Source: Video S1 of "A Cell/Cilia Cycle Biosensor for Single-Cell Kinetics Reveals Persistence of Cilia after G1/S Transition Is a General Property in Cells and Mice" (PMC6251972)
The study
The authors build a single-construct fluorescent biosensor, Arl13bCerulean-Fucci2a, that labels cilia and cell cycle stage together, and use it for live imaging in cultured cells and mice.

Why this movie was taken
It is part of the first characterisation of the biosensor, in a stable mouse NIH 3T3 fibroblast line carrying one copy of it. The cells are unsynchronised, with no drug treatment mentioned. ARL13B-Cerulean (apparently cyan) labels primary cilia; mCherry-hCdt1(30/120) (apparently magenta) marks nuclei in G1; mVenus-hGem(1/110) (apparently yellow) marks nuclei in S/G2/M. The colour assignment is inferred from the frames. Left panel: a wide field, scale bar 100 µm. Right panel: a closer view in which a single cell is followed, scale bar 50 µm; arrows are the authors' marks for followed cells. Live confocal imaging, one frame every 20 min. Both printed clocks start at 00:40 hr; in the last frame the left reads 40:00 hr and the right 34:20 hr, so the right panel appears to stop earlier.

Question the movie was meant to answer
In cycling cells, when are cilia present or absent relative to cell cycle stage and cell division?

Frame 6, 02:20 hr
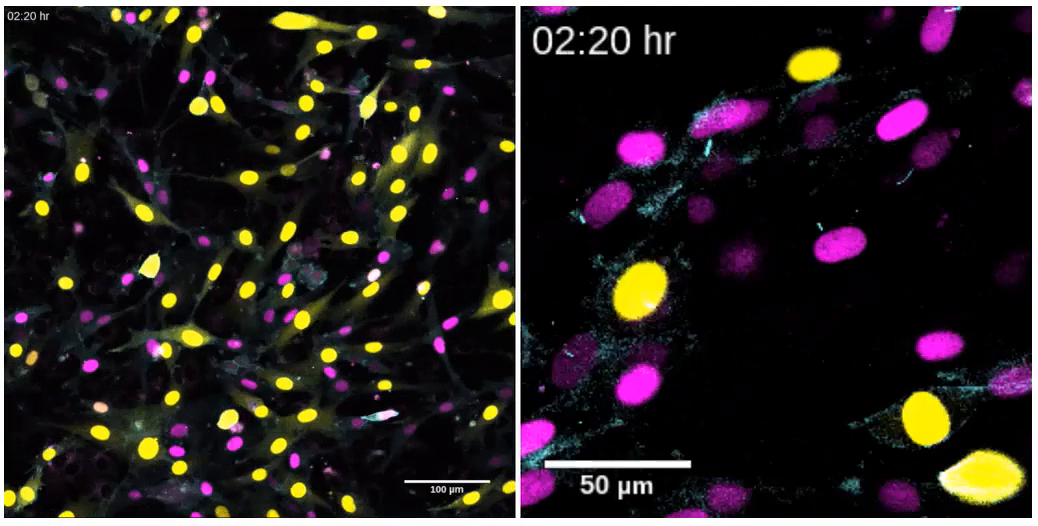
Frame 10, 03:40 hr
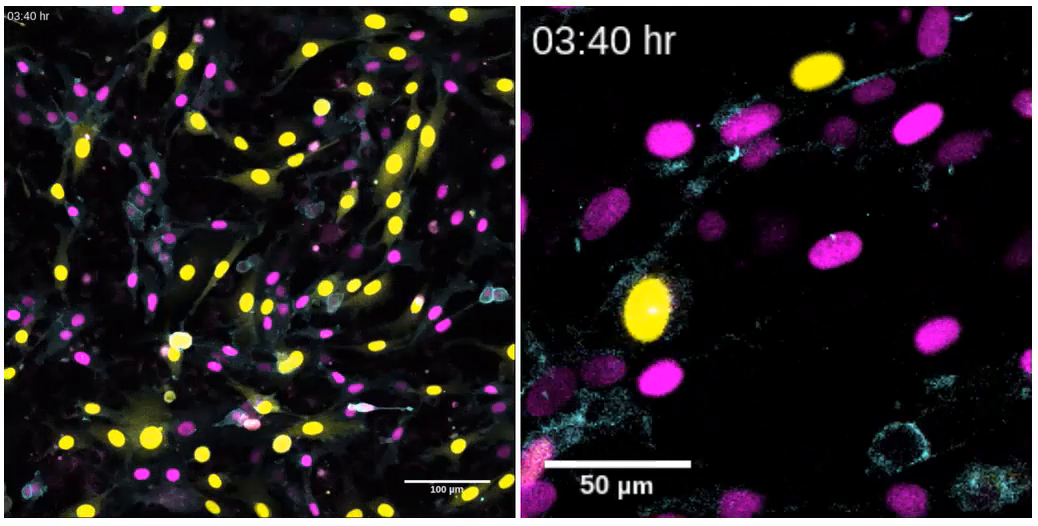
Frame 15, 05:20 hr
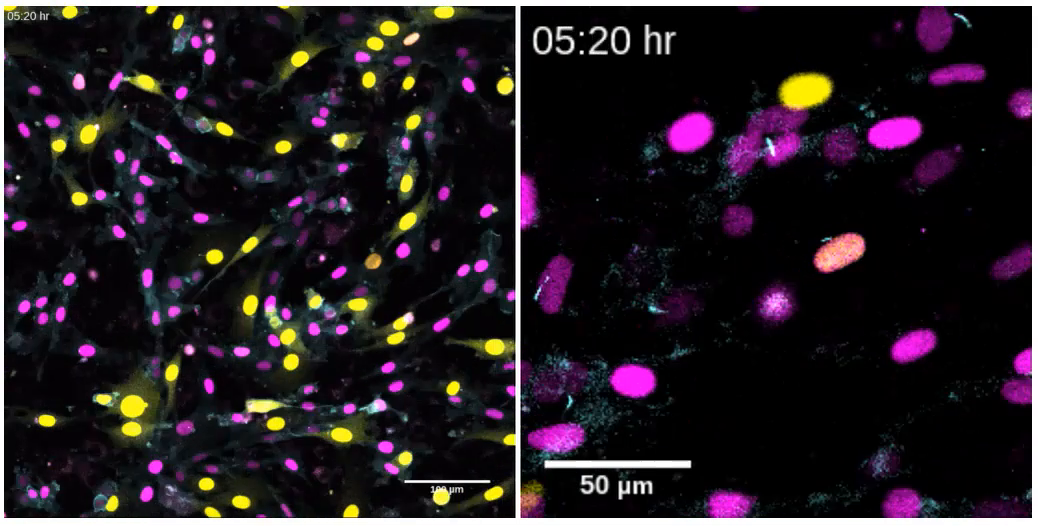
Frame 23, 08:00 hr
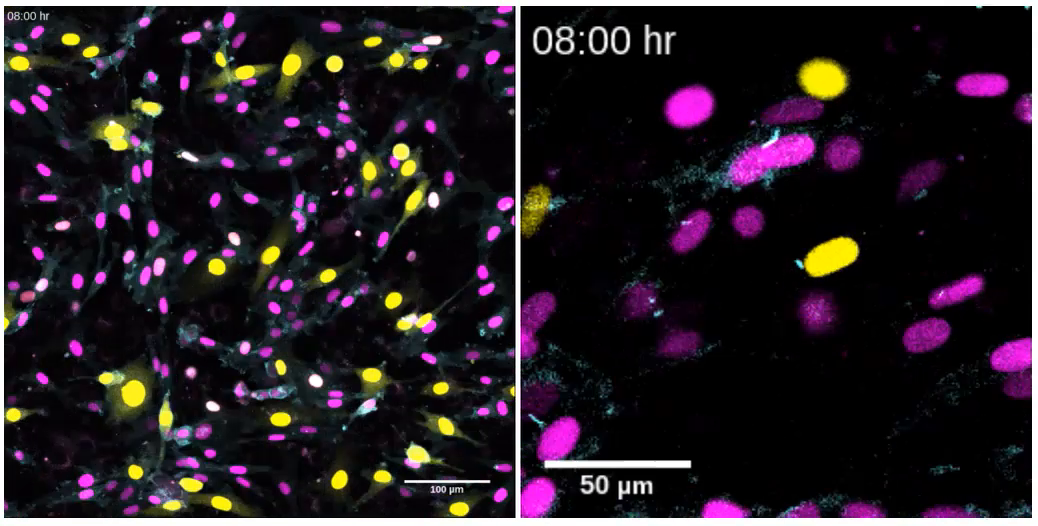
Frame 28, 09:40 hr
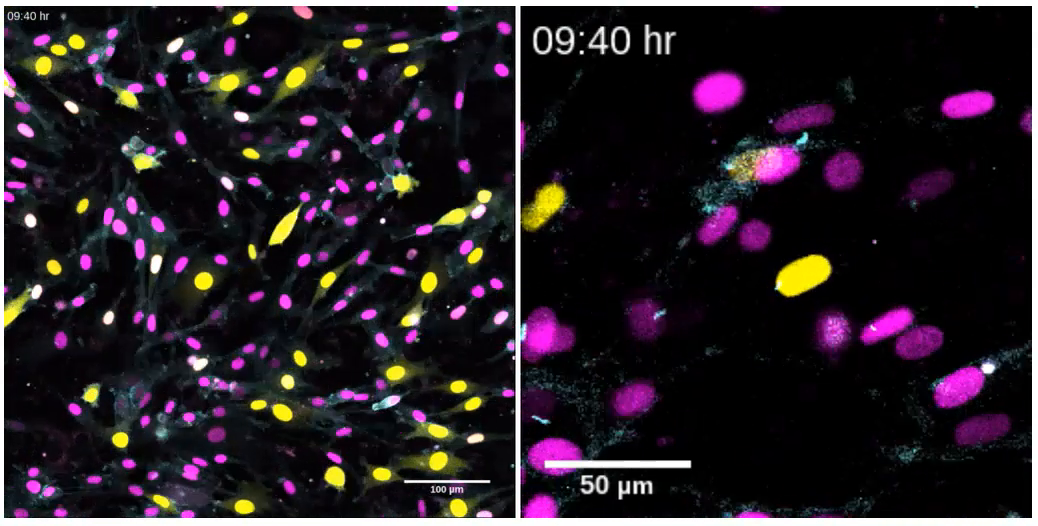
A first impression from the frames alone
ARL13B may survive this division and seed an early daughter cilium. Seen: a bright ARL13B spot stays over the mother's nucleus to about 04:00, remains at the same place at 05:00 after hGem has gone, is two small pieces by about 06:00-07:20, and a clear rod stands beside a dim hCdt1 nucleus by about 09:20-10:40. Established: ciliary membrane can be retained at the mother centriole through mitosis in some cell types and favour early re-ciliation. Inference: this cell may have kept a remnant, unlike the central cell, whose rod vanished at mitosis and returned 6-8 h later. An overlapping G1 neighbour could own it all.

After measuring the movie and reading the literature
Overlapping neighbour's cilium mimics one surviving division
In the one cell at issue, a bright cilium spot that seems to outlast a cell division was already there on a neighbouring non-dividing cell, which slid across the mother before she divided.

The tests that would settle this, a centriole marker and z-sections through mitosis, cannot be run on this flat movie, and only one cell is at issue. Within that limit the description is right and the proposed cause is not supported.

A bright ARL13B spot lies over the hGem-positive mother for eight frames, is still there when hGem has gone, separates into two pieces, and is followed by a rod. The decisive evidence comes earlier than the frames first listed. In frames 2-4 the spot is outside the mother, on a dim hCdt1 (G1) nucleus coming from the right. The two travel left and down together while the mother moves up. The G1 nucleus then passes under or over the saturated hGem nucleus, and the spot now looks like the mother's. It barely moves (SD under 1.5 px) while her nucleus shifts (SD 4-8 px), although their small steps are weakly correlated.

When hGem fades, an hCdt1 nucleus is already beside the spot. In the central cell hCdt1 takes three to four frames to return after hGem loss, so this nucleus is too early to be a daughter. Two nuclei then brighten and leave, as daughters would. A third, very dim one remains near the rod. The owner of the later rod is less certain than that of the early spot: it is as near to the left daughter as to the third nucleus for several hours, but stays put when that daughter moves off. No compact focus passed through mitosis in 0 of 3 other divisions in the close view. Overlap of a rod with an hGem nucleus occurs again at frames 78-89, so it is not a rare view.

One detail remains open. From frame 16 to 23 a compact dot sits beside the rod and then fades. I first read it as a piece shed by the neighbour's cilium, a process the paper reports in G1. The budget does not favour that: the rod alone is as bright as the cilium before the overlap, so the dot looks added. It may be a brief daughter structure or another object. A remnant from the mother is not excluded, but the dot does not grow into a cilium, and I put that at about 6%.

The paper does not report this cell. It defines disassembly as complete ARL13B loss, mentions remnants only by citing neural progenitors, and warns that cilia can be hard to assign to cells.

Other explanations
(a) Mother's remnant inherited by a daughter: about 6%. For: the dot looks like added signal at division; a faint second focus lies left of the spot at frames 12-13; the dot stays 3.4-6.3 um from a daughter-like nucleus at frames 18-23. Against: main spot came from outside the mother; no rod of hers in frames 1-4; the dot fades by frame 24 and does not grow into the rod.
(b) The dot (not the rod) is a separate or short-lived daughter structure: about 50% for the dot. For: added signal; proximity. Against: the dot moved 11 px while that nucleus moved 49.
(c) The dot is a scission fragment of the neighbour's G1 cilium: about 30% for the dot. For: it emerges next to the spot, sum similar just before and after separation (13,200 and 12,100); G1 decapitation is in Fig. 4. Against: the rod alone equals the pre-overlap cilium, so little was lost; 20-min sampling.
(d) The rod belongs to the left daughter: about 15%. For: within 5-10 um at frames 18-28. Against: it stays when that nucleus leaves.
(e) hGem bleed-through or saturation: under 2%; the spot exists off hGem and after hGem loss.

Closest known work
PMC6251972 (opened) is nearest: same movie and line; complete ARL13B loss before cytokinesis, inherited timing of re-ciliation, G1 decapitation, and a citation of Paridaen et al. 2013 for remnant inheritance in neocortical progenitors (that paper not opened). Nothing new is left once overlap is accounted for.
PMC4393111 (opened in part): NIH 3T3; Dzip1 at the centrosome with the grandmother centriole after mitosis; the same asymmetry theme, but my search for 'remnant' returned no such passage.
PMC7252506 (opened in part): chick neurons retain an Arl13b+ particle that elongates, but after apical abscission, not mitosis.
PMC8789910 (search result only): actin-dependent ciliary fission.

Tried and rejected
My first reading that the dot was most likely shed by the neighbour's cilium was weakened by the signal budget against frames 2-4 and isolated-cilium controls. Rod-to-nucleus distance does not identify the owner. Segmentation failed where nuclei touch the hGem halo. The mmc3 division finder gave 165 mostly spurious events, so no rate is claimed. In the central division a small ARL13B dot appears beside the right daughter at about frames 68-74, owner unknown, so absence of early post-mitotic dots is not shown there. Intensities are from 8-bit display-scaled video.

